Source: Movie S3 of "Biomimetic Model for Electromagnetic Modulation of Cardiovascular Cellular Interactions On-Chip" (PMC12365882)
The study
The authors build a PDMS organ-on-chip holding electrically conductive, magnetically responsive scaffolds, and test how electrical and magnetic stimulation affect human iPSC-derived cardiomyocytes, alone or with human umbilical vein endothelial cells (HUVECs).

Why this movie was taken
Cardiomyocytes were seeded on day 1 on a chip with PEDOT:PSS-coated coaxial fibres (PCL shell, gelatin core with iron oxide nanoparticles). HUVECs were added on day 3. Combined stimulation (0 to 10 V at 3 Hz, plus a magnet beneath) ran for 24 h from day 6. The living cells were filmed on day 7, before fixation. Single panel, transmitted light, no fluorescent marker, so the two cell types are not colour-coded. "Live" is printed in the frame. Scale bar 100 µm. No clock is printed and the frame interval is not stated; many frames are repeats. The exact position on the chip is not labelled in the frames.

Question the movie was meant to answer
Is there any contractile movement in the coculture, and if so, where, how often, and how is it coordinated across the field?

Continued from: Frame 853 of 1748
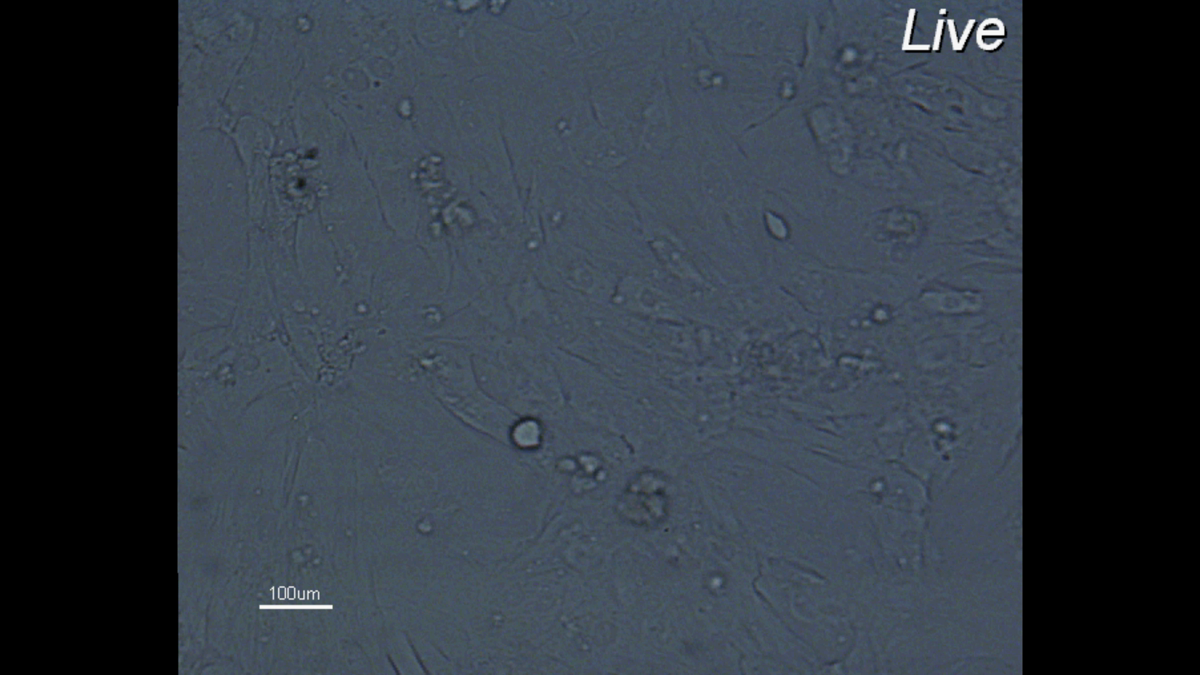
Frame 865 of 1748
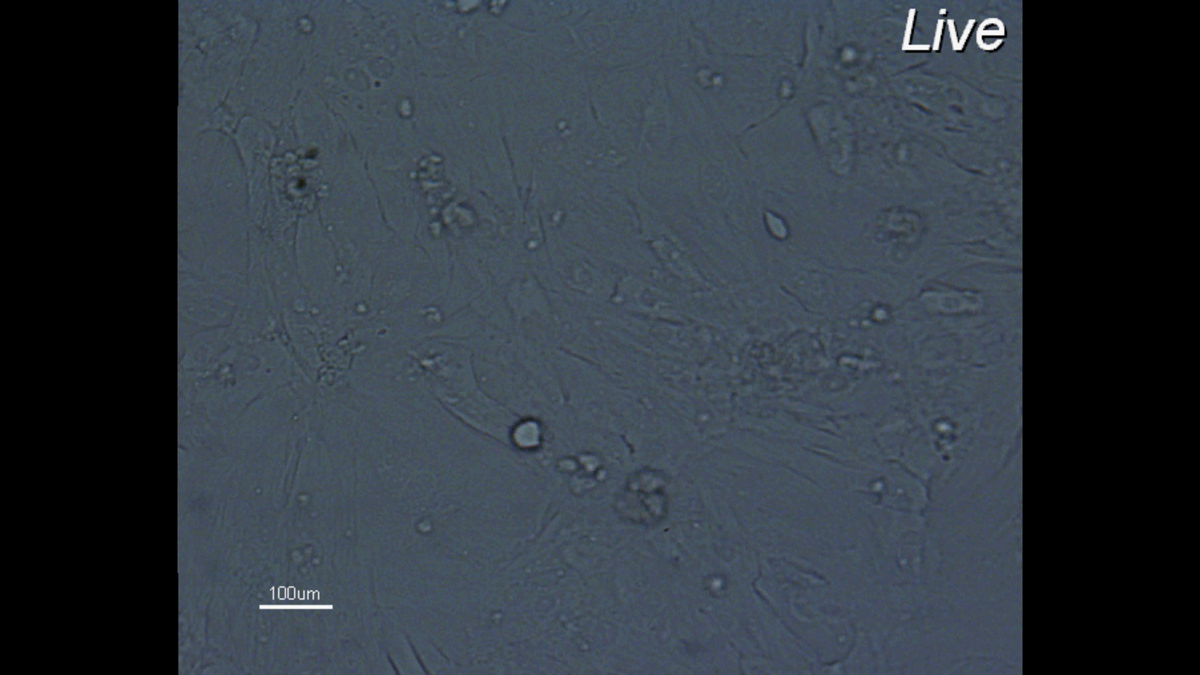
Relaxation begins, and it does not start everywhere at once. The small rounded body above the flat cell comes back about 2 µm and the rounded clusters beside the bright round body recoil by a similar amount, while the granular cluster next to the flat cell is still held in its pulled position and the round body above the large granular patch has given back only about half a micrometre. The flat cell's border softens as its group lets go.

Contraction switched on almost simultaneously, whereas the release is staggered. Action potential length, calcium removal and stiffness of the surroundings can all differ between cardiomyocyte groups, and groups still contracting will tug those that have already slackened. The streaks in the middle of the layer sharpen as that part flattens, so the opposite change in the flat cell and the streaks is compatible with one mechanical event. The slight tone shift across the field adds an exposure effect but cannot move cells in different directions.

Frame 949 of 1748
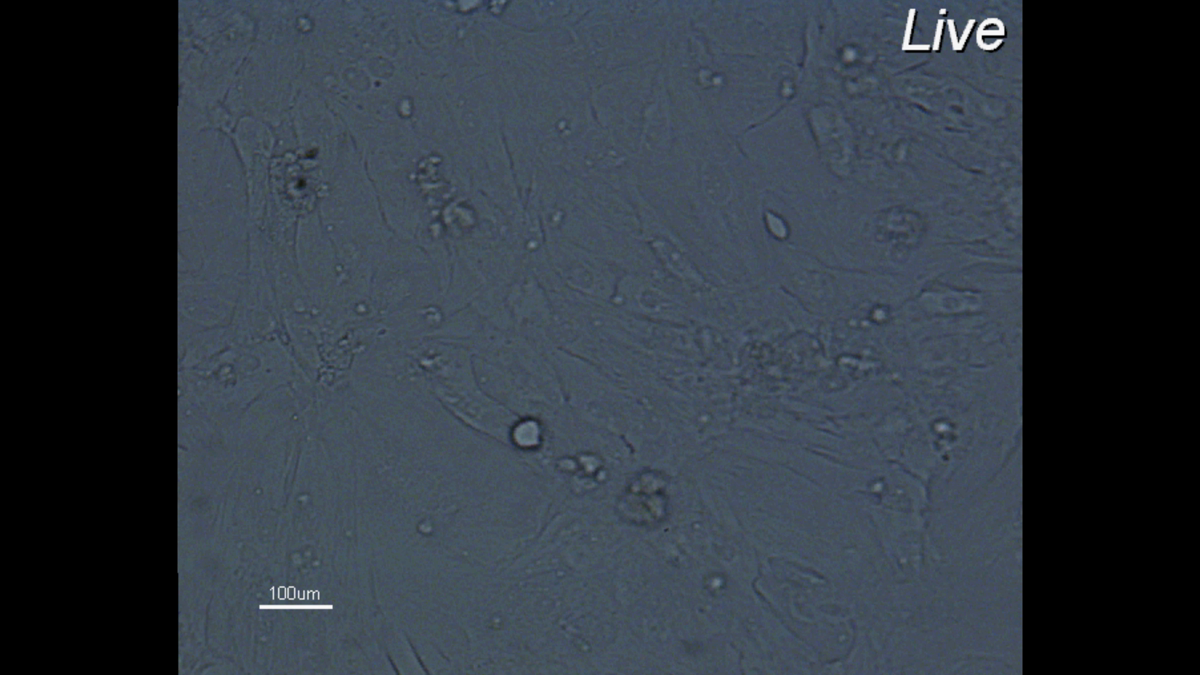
The coculture completes its relaxation by about frame 883–900, rests, and starts a new contraction around frame 940. The broad flat cell beyond the spindle-shaped body follows these phases directly: it loses definition, stays faint through the rest, and regains a crisp border at the end as its group shortens. The small round body above the large granular patch drifts back toward the middle of the layer and is then pulled out again, and the rounded clusters beside the bright round body are drawn 3 µm toward the flat cells beyond them.

The rounded bodies do not share one direction because each is carried toward its nearest contracting group. That is what a layer with several cardiomyocyte centres should do, and not what drift should do. The spindle-shaped body lies outside these groups and hardly moves. The new onset comes about 115–125 frames after the last, in keeping with the earlier spacing once the coarse camera updates are allowed for.

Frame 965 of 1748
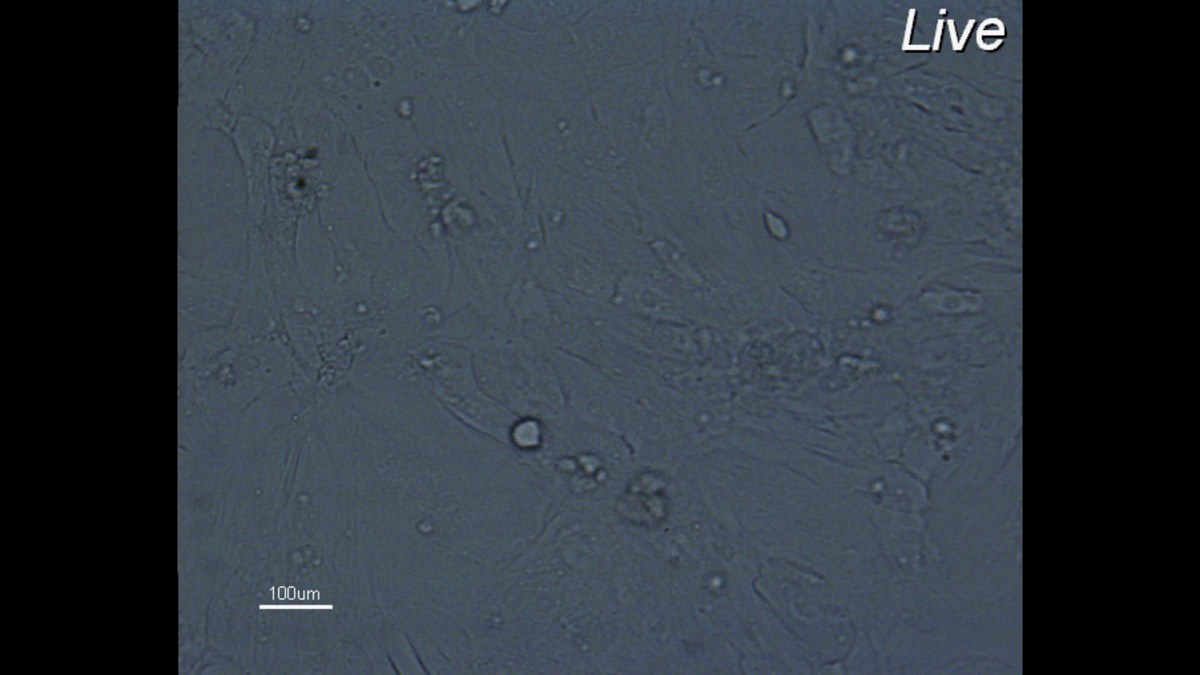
The contraction that has just started deepens to near its peak. The flat cell's lower lobe becomes better defined and the small rounded body above it moves a little less than a micrometre farther from the middle of the layer, while the round body above the large granular patch moves about 1 µm in the same direction. The rounded cluster and the small round body beyond it, on the far side of the contracting flat cells, are drawn about 0.5–1 µm closer to those cells.

The cells near the flat cell are thus being pulled away from the middle, toward their own contracting centre, and not inward. No release is visible because sarcomeres are still shortening; the interval covers only a small part of a beat. The spindly cell nearer the middle loses definition while other streaks sharpen, as expected where some cells bunch and thicken and their neighbours are stretched. The large granular patch shows little net movement because cells on both of its sides are pulled toward the same region.

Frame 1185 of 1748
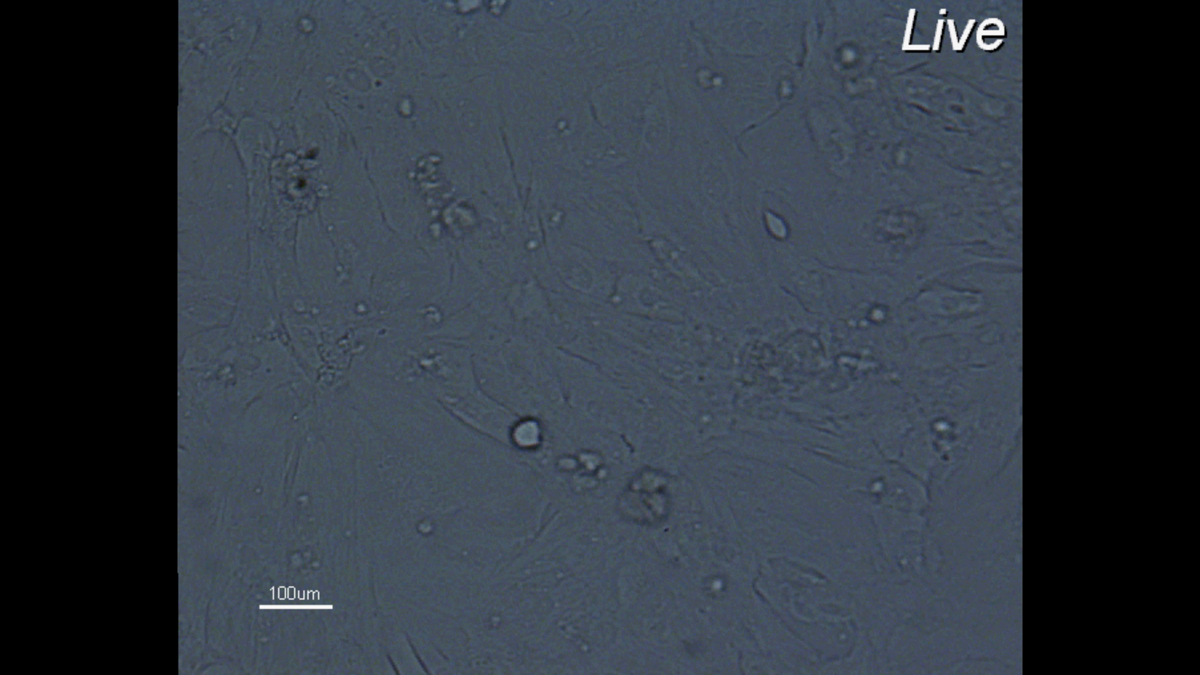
The coculture relaxes by about frame 1012, rests, beats once more around frame 1078, relaxes around frame 1141 and is at rest at the end. One whole contraction–relaxation cycle therefore lies inside this interval, with every group taking part: the flat and elongated cells beyond the spindle-shaped body sharpen and soften, the round body above the large granular patch swings out nearly 4 µm and returns, and the rounded clusters beside the bright round body are drawn in and released.

Frames compared only at the start and end mix a contracted state with a resting one, so bodies seem to shift in unrelated directions; each is simply returning from its own centre of pull. The excursions are as large as in the first beats, so there is no sign of fatigue. Independently of the beat, the rounded granular cluster now rests about 4 µm nearer the spindle-shaped body than at the start. Its neighbours have hardly drifted, so this is probably slow migration or loosening of that cluster.

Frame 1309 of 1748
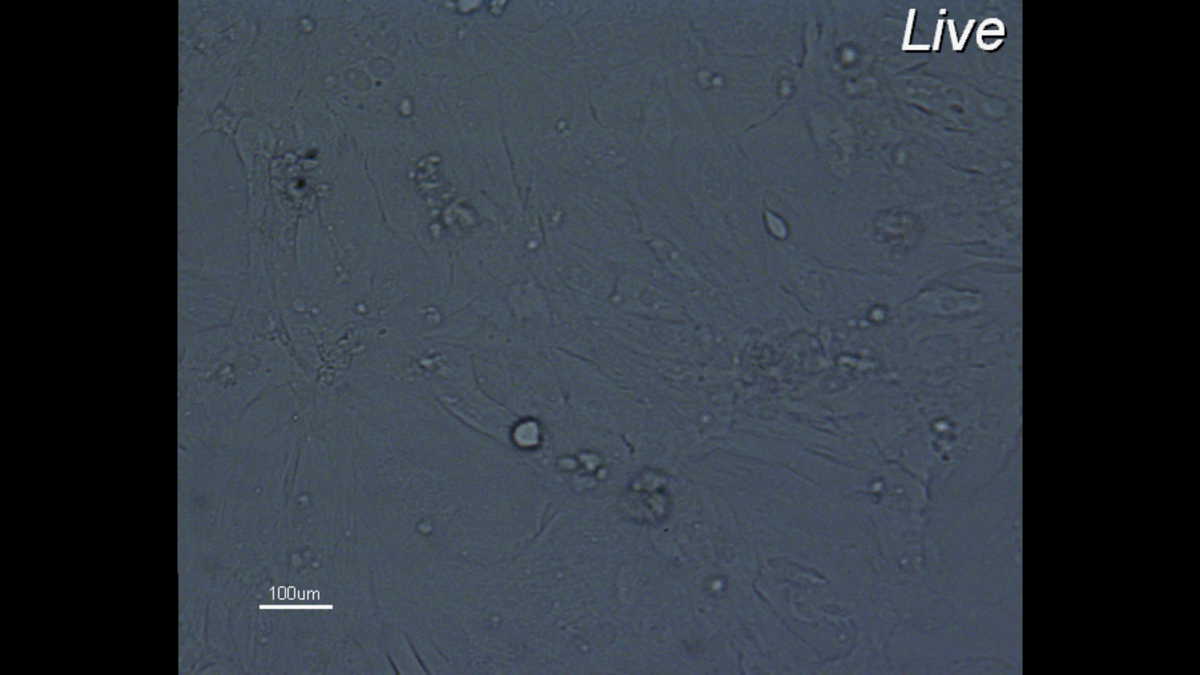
The coculture performs one complete beat. The cells contract around frame 1201, begin to release about 40 frames later, have half relaxed by about frame 1267 and rest at the end. The flat cell's near border and lower lobe sharpen and then fade step by step, which is the same cycle: a fast shortening, a held contraction and a slower lengthening as calcium is cleared. The attachments do move, with the round body above the large granular patch going out almost 4 µm and coming back to its resting place.

The thin cell edge beneath the spindle-shaped body changes out of step with the flat cell. It belongs to the region between contracting groups, where a passive margin is taut when its neighbours pull and free when they slacken, so it need not sharpen together with them. Start and end frames are both at rest and look alike, which hides the beat between them. The contraction follows the previous one by about 125 frames and involves both sides of the layer.

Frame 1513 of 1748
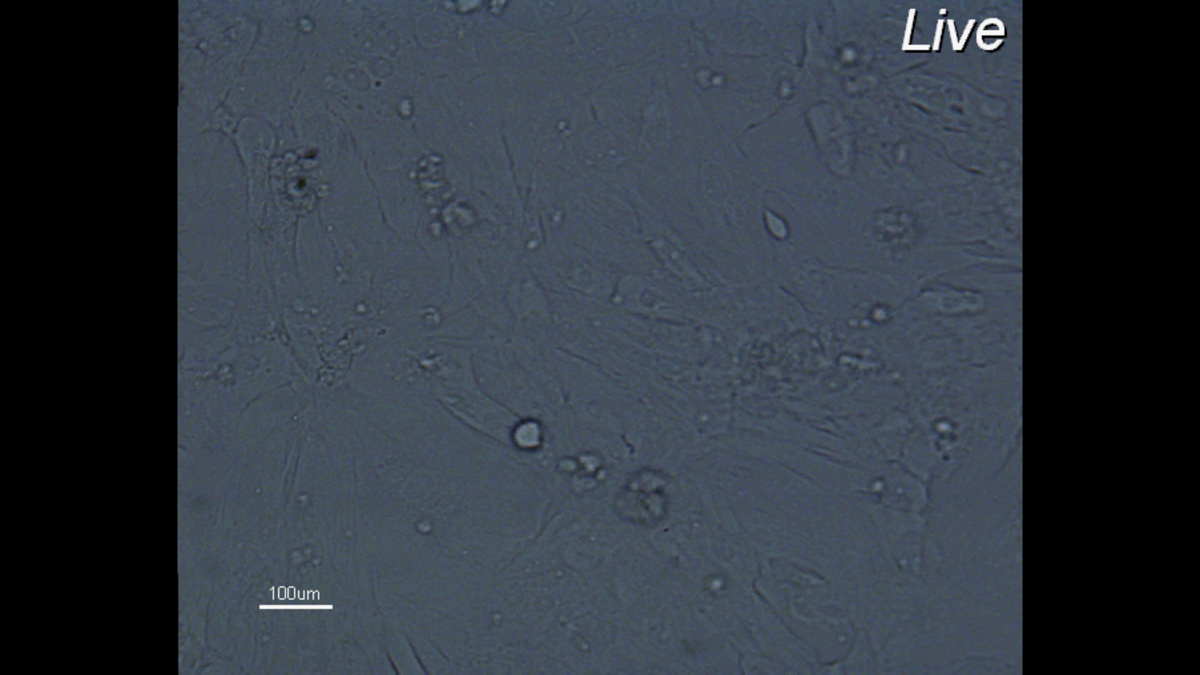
The coculture beats twice here. The cells contract around frame 1330, have half relaxed by about frame 1390, rest, contract again around frames 1456–1465, and are starting to let go at the end. The flat cell beyond the spindle-shaped body is faint, sharp, faint and sharp in turn, and the elongated cell on its side follows, relaxing somewhat later. With a contraction about every 127 frames since the start, the rhythm is steady.

The rounded bodies that move 2–5 µm have no common direction because the layer contracts toward several centres: within the flat cell's group, at the elongated cell, between the middle of the layer and the large granular patch, among the flat cells beyond the rounded clusters, and in the far corner of the opposite side. These centres start together, which makes a shared electrical trigger probable. The field is thus coordinated in time although the pull is not uniform in direction. Cells lying between the centres are stretched at each beat, as passive endothelial cells would be, though identity is not marked.

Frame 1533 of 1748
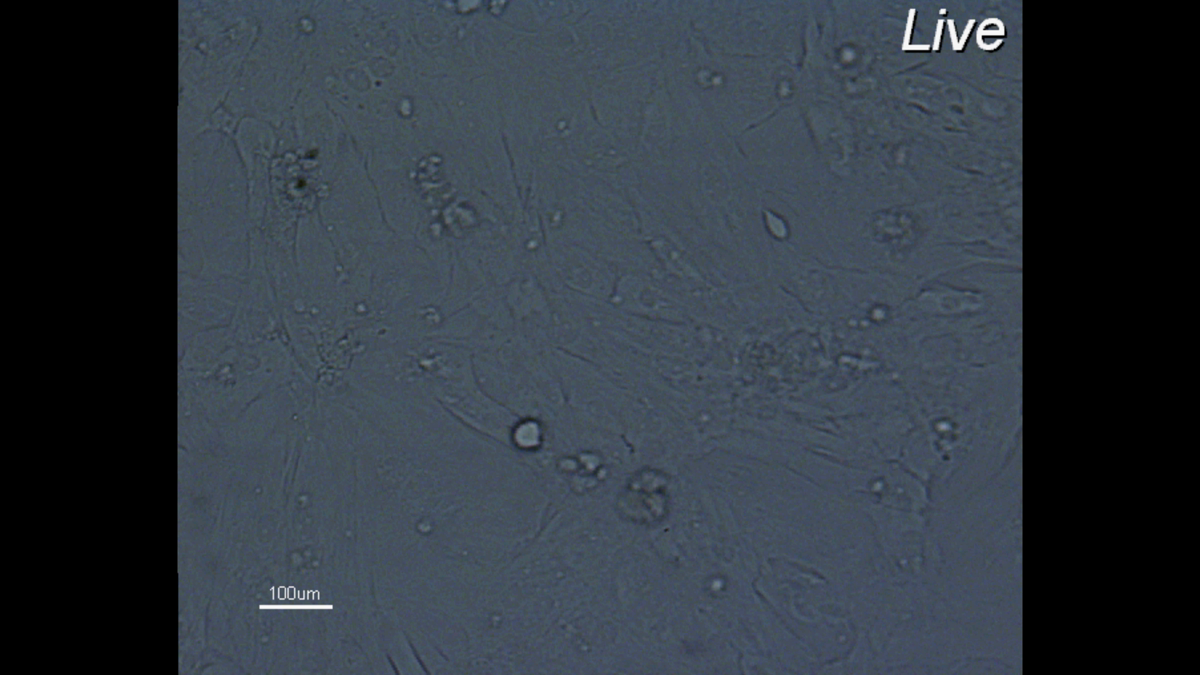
The coculture relaxes from its contraction. Over these frames the remaining shortening falls from about two thirds to one quarter: the flat cell beyond the spindle-shaped body loses its outline, the small rounded body above it and the round body above the large granular patch each return 1–1.5 µm toward the middle of the layer, and the rounded granular cluster moves more than 2 µm back from the flat cell. The rounded cluster beside the bright round body recoils by nearly 2 µm.

A single relaxation does explain opposite contrast changes far apart. Where cells were bunched and thick they flatten and fade, as in the lobes of the large granular patch, and where they were stretched they recover and may look crisper. The spindle-shaped body keeps its place. The late tone shift is an exposure effect on top of this. Lengthening sarcomeres and elastic recoil of the layer are the probable cause.

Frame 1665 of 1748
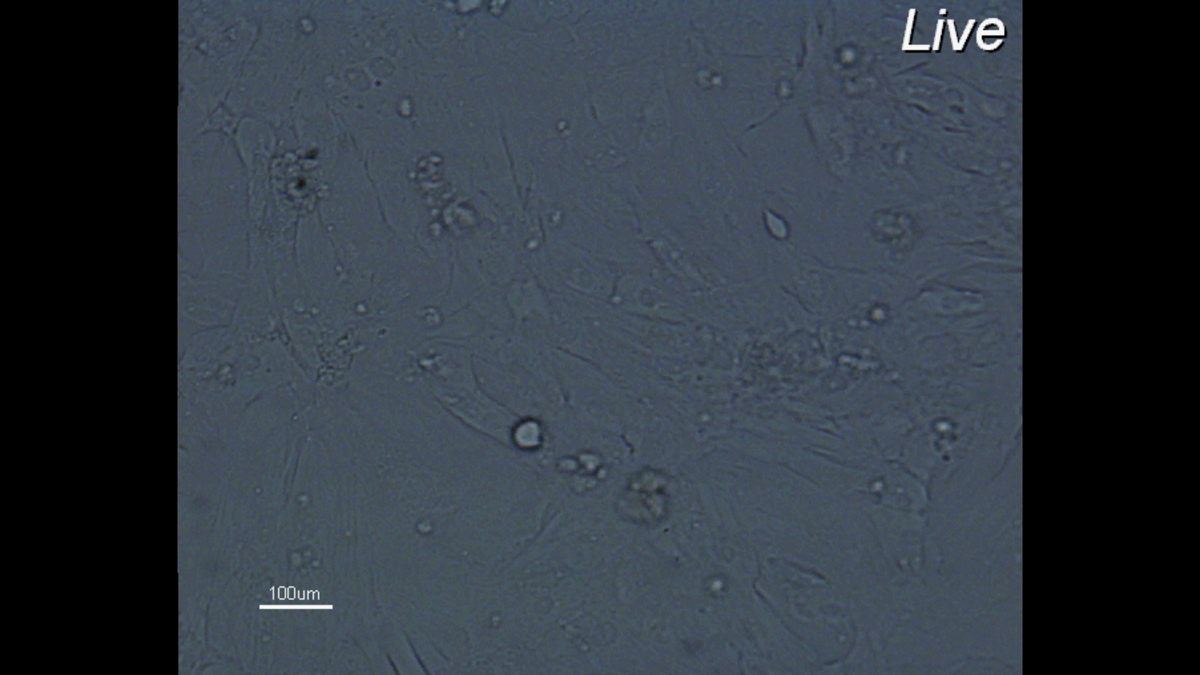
The coculture goes through another full beat. The cells finish the previous relaxation, rest, contract around frames 1576–1597, and have half released by about frame 1648, so that only a quarter of the shortening is left at the end. The flat cell's border, faint, then sharp, then soft, marks these three phases. The round body above the large granular patch and the rounded clusters beside the bright round body go out and back with it by 3–4 µm.

The elongated cell leading to the bright round body sharpens as the tissue beside it is pulled, although the bright body itself moves little. The thin edge beneath the spindle-shaped body outlasts the flat cell's sharp phase, in keeping with a release that is staggered between groups. Separate groups, with nearly still cells between them, again contract within about one camera update of each other. The pull need not cross the whole layer as one wave of movement: coupled cardiomyocyte groups can be triggered together and each deform its own surroundings.

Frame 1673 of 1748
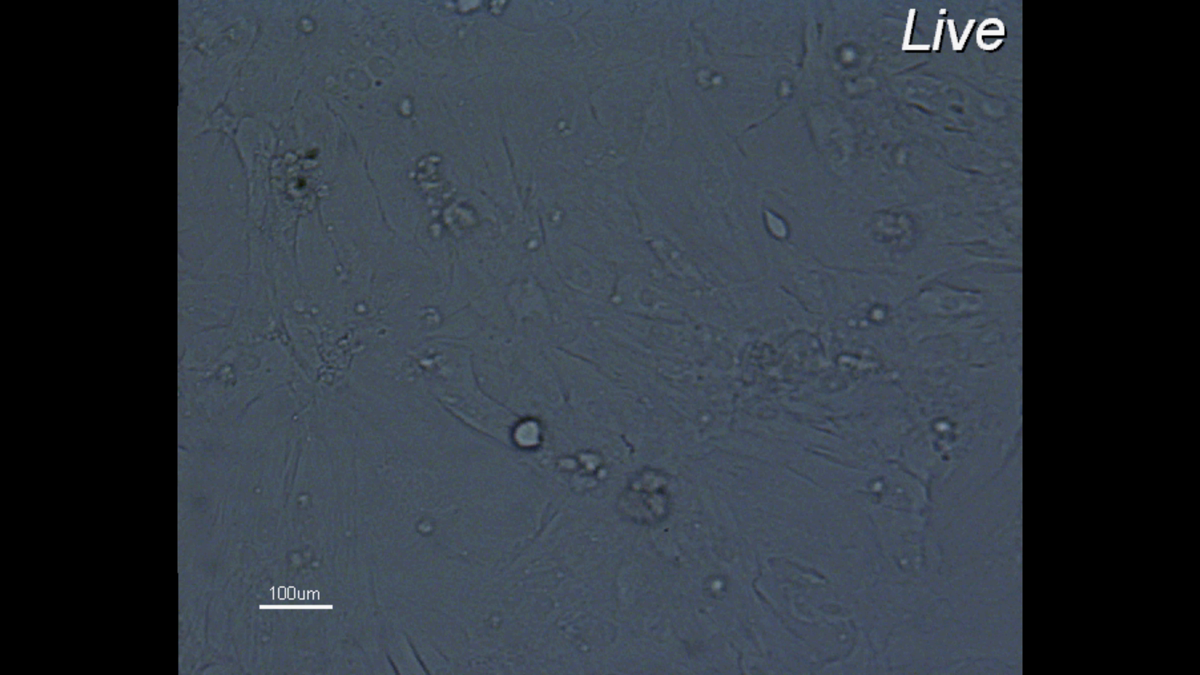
The last part of the relaxation runs out. Over these few frames the remaining displacement falls almost to the resting level: the rounded cluster beside the bright round body and the round body above the large granular patch each settle by about 0.5–1 µm, and the rounded body above the flat cell moves back by a similar amount after its recoil. Flat cells gain detail on both sides of the layer and one lobe of the large granular patch recovers its arched border as cells that were bunched or stretched return to their resting shape.

This is the slow tail of a beat, when most calcium has been cleared and the elastic layer brings the cells back. The focal plane probably contributes to the contrast of the smallest, raised bodies. No new contraction starts, and the changes are too small to be one.

